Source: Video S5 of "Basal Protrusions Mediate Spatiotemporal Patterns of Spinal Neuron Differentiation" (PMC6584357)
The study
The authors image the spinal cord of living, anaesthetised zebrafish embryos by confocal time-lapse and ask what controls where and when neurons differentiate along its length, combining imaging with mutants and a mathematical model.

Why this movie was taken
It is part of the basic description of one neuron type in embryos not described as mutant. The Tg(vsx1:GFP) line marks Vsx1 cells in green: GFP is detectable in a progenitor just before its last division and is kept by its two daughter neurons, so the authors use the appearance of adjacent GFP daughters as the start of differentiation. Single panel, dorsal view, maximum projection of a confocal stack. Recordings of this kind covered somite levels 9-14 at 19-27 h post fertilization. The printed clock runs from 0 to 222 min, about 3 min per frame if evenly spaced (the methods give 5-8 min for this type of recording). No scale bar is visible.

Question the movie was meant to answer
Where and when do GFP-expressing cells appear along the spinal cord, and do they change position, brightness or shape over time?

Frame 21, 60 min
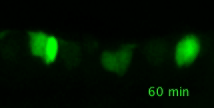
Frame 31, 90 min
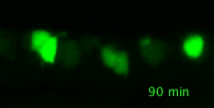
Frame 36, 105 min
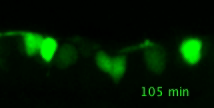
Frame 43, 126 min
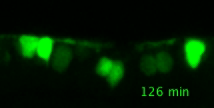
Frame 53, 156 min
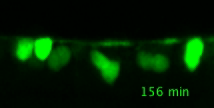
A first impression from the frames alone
Two similarly faint cells diverge: one divides, while its counterpart beside an older pair brightens without a proven division. Seen: at about 57-105 min both cells are similarly dim. The gap cell divides at 126 min. The cell touching the first pair rounds briefly at 108-111 min, then is notched, oval and finally wedge-shaped through 222 min. The notes put its GFP at about twice the level at which the gap cell divided. Background says GFP appears just before the last division, so a wait of over 2 h is unexpected. Inference: mitosis may be delayed by contact with older neurons, the cell may differentiate without dividing, or the recurrent notch may be two sisters overlapping in depth. It also shows that vsx1 can switch on directly beside existing neurons.

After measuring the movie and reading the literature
Seemingly undivided cell is probably an overlapping pair
A faint cell beside older neurons seems to brighten for hours without dividing, but the paper's own figure labels it as two sister cells within the movie and shows two separate bodies there after the movie ends.

Vsx1 progenitors in the zebrafish cord switch on GFP, divide once and leave two neurons. The first reader saw two progenitors light up together: the one in the gap divided at 126 min, while the one touching an older pair seemed only to brighten. That would be odd, since GFP is said to appear immediately before the last division.

First, what cannot be tested. There is no z-stack, nuclear marker or lineage label, there is one cell of each kind, and the two other movies opened carry a membrane label. A two-peak test on every frame was inconclusive. The left cell shows a dip in 0 of 15 frames at 105-147 min, 5 of 11 at 150-180 min and 0 of 14 at 183-222 min. The same test gives false dips in 6 of 16 and 6 of 18 frames before division, and finds the known right-hand sisters in only 2 of 8 early frames, though 13 of 14 late ones.

The description is partly right. Both cells are equally dim at 72-105 min, and the gap cell rounds up and splits at 126 min. The other shows no clean cleavage and reaches twice the gap cell's pre-division brightness only at about 207-213 min. Total GFP in the two rises similarly, so they differ mainly in visible shape. The left cell is round at 99-102 min, then resembles a bright disc over a dimmer crescent, is notched at 177 min, and ends as a bright body with a dimmer left shoulder. These shapes suggest, but do not prove, two bodies overlapping in a flattened view.

The source figure decides the main question. Figure 4C is the same recording, continued past the movie's end. The authors put one dot on this object at 2h15 and two at 2h45, inside the movie. At 4h06 and 4h24 two separate bodies are visible. Differentiation without division is also unlikely given 0 singlets in 195 labelled vsx1 clones elsewhere. I put division within the movie at 0.85.

Its timing is open: the shapes allow about 105 min, the authors' dots suggest 135-165 min. A delay of up to about 40 min relative to the gap cell is therefore possible, but contact as its cause is untested, and the paper's model finds little role for soma-to-soma signalling. New pairs beside older ones are the reported infilling pattern: 68.3% of events within 20 um are 2-3.5 h apart. The inferred delay or failure to divide is not supported; the sister pair is already marked in the source paper.

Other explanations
1. Division somewhat later than the gap cell because of contact with older neurons. For: one dot at 2h15 when the gap pair already has two; so a delay of up to about 40 min is compatible with the figure. Against: an earlier division is also compatible with the pixels; n = 1 vs 1; no test of contact; the model with soma-to-soma inhibition fits worse (Fig S8). Contact as cause 0.05.
2. Differentiation without division. For: no cleavage seen, two-peak test negative late. Against: two bodies at 4h06-4h24; 0 of 195 singlets among vsx1-labelled clones in PMC9799969. 0.03.
3. Second body is an unrelated Vsx1 cell appearing in depth. For: no lineage marker; faint GFP below the first pair late on. Against: authors colour the two as sisters. 0.07.
4. Division only after the movie (222-246 min). For: 0 of 14 late frames have a dip. Against: the authors' two dots at 2h45. 0.05.
5. Notch and crescent are glare or overlap of the saturated neighbour: may well shape the left edge, cannot make two bodies at 4h06.

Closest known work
PMC6584357 (source, opened): same cell labelled as a sister pair; says nothing of overlap in depth or its exact division time. PMC9799969 (opened, passages): vsx1:GFP progenitors imaged every 5 min divide into pairs, 0 of 195 singlets; different labelling, no test of neighbours. PMC5356445 (opened, passages): 5 of 6 spinal non-apical mitoses at 24 hpf are Vsx1:GFP positive; no onset-to-division timing against neighbours seen. PMC7279403: abstract only. Kimura et al. 2008: cited there, not opened. Nothing is left as new beyond an unresolved timing difference in one cell.

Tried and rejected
Two-peak test as proof of two bodies: too many false positives and misses. Integrated brightness as evidence of divergence: curves are close. Area step as division marker: mask unstable beside the saturated neuron. Other movies as controls: wrong label. Three searches found no report of vsx1 progenitors held undivided by contact with older neurons.

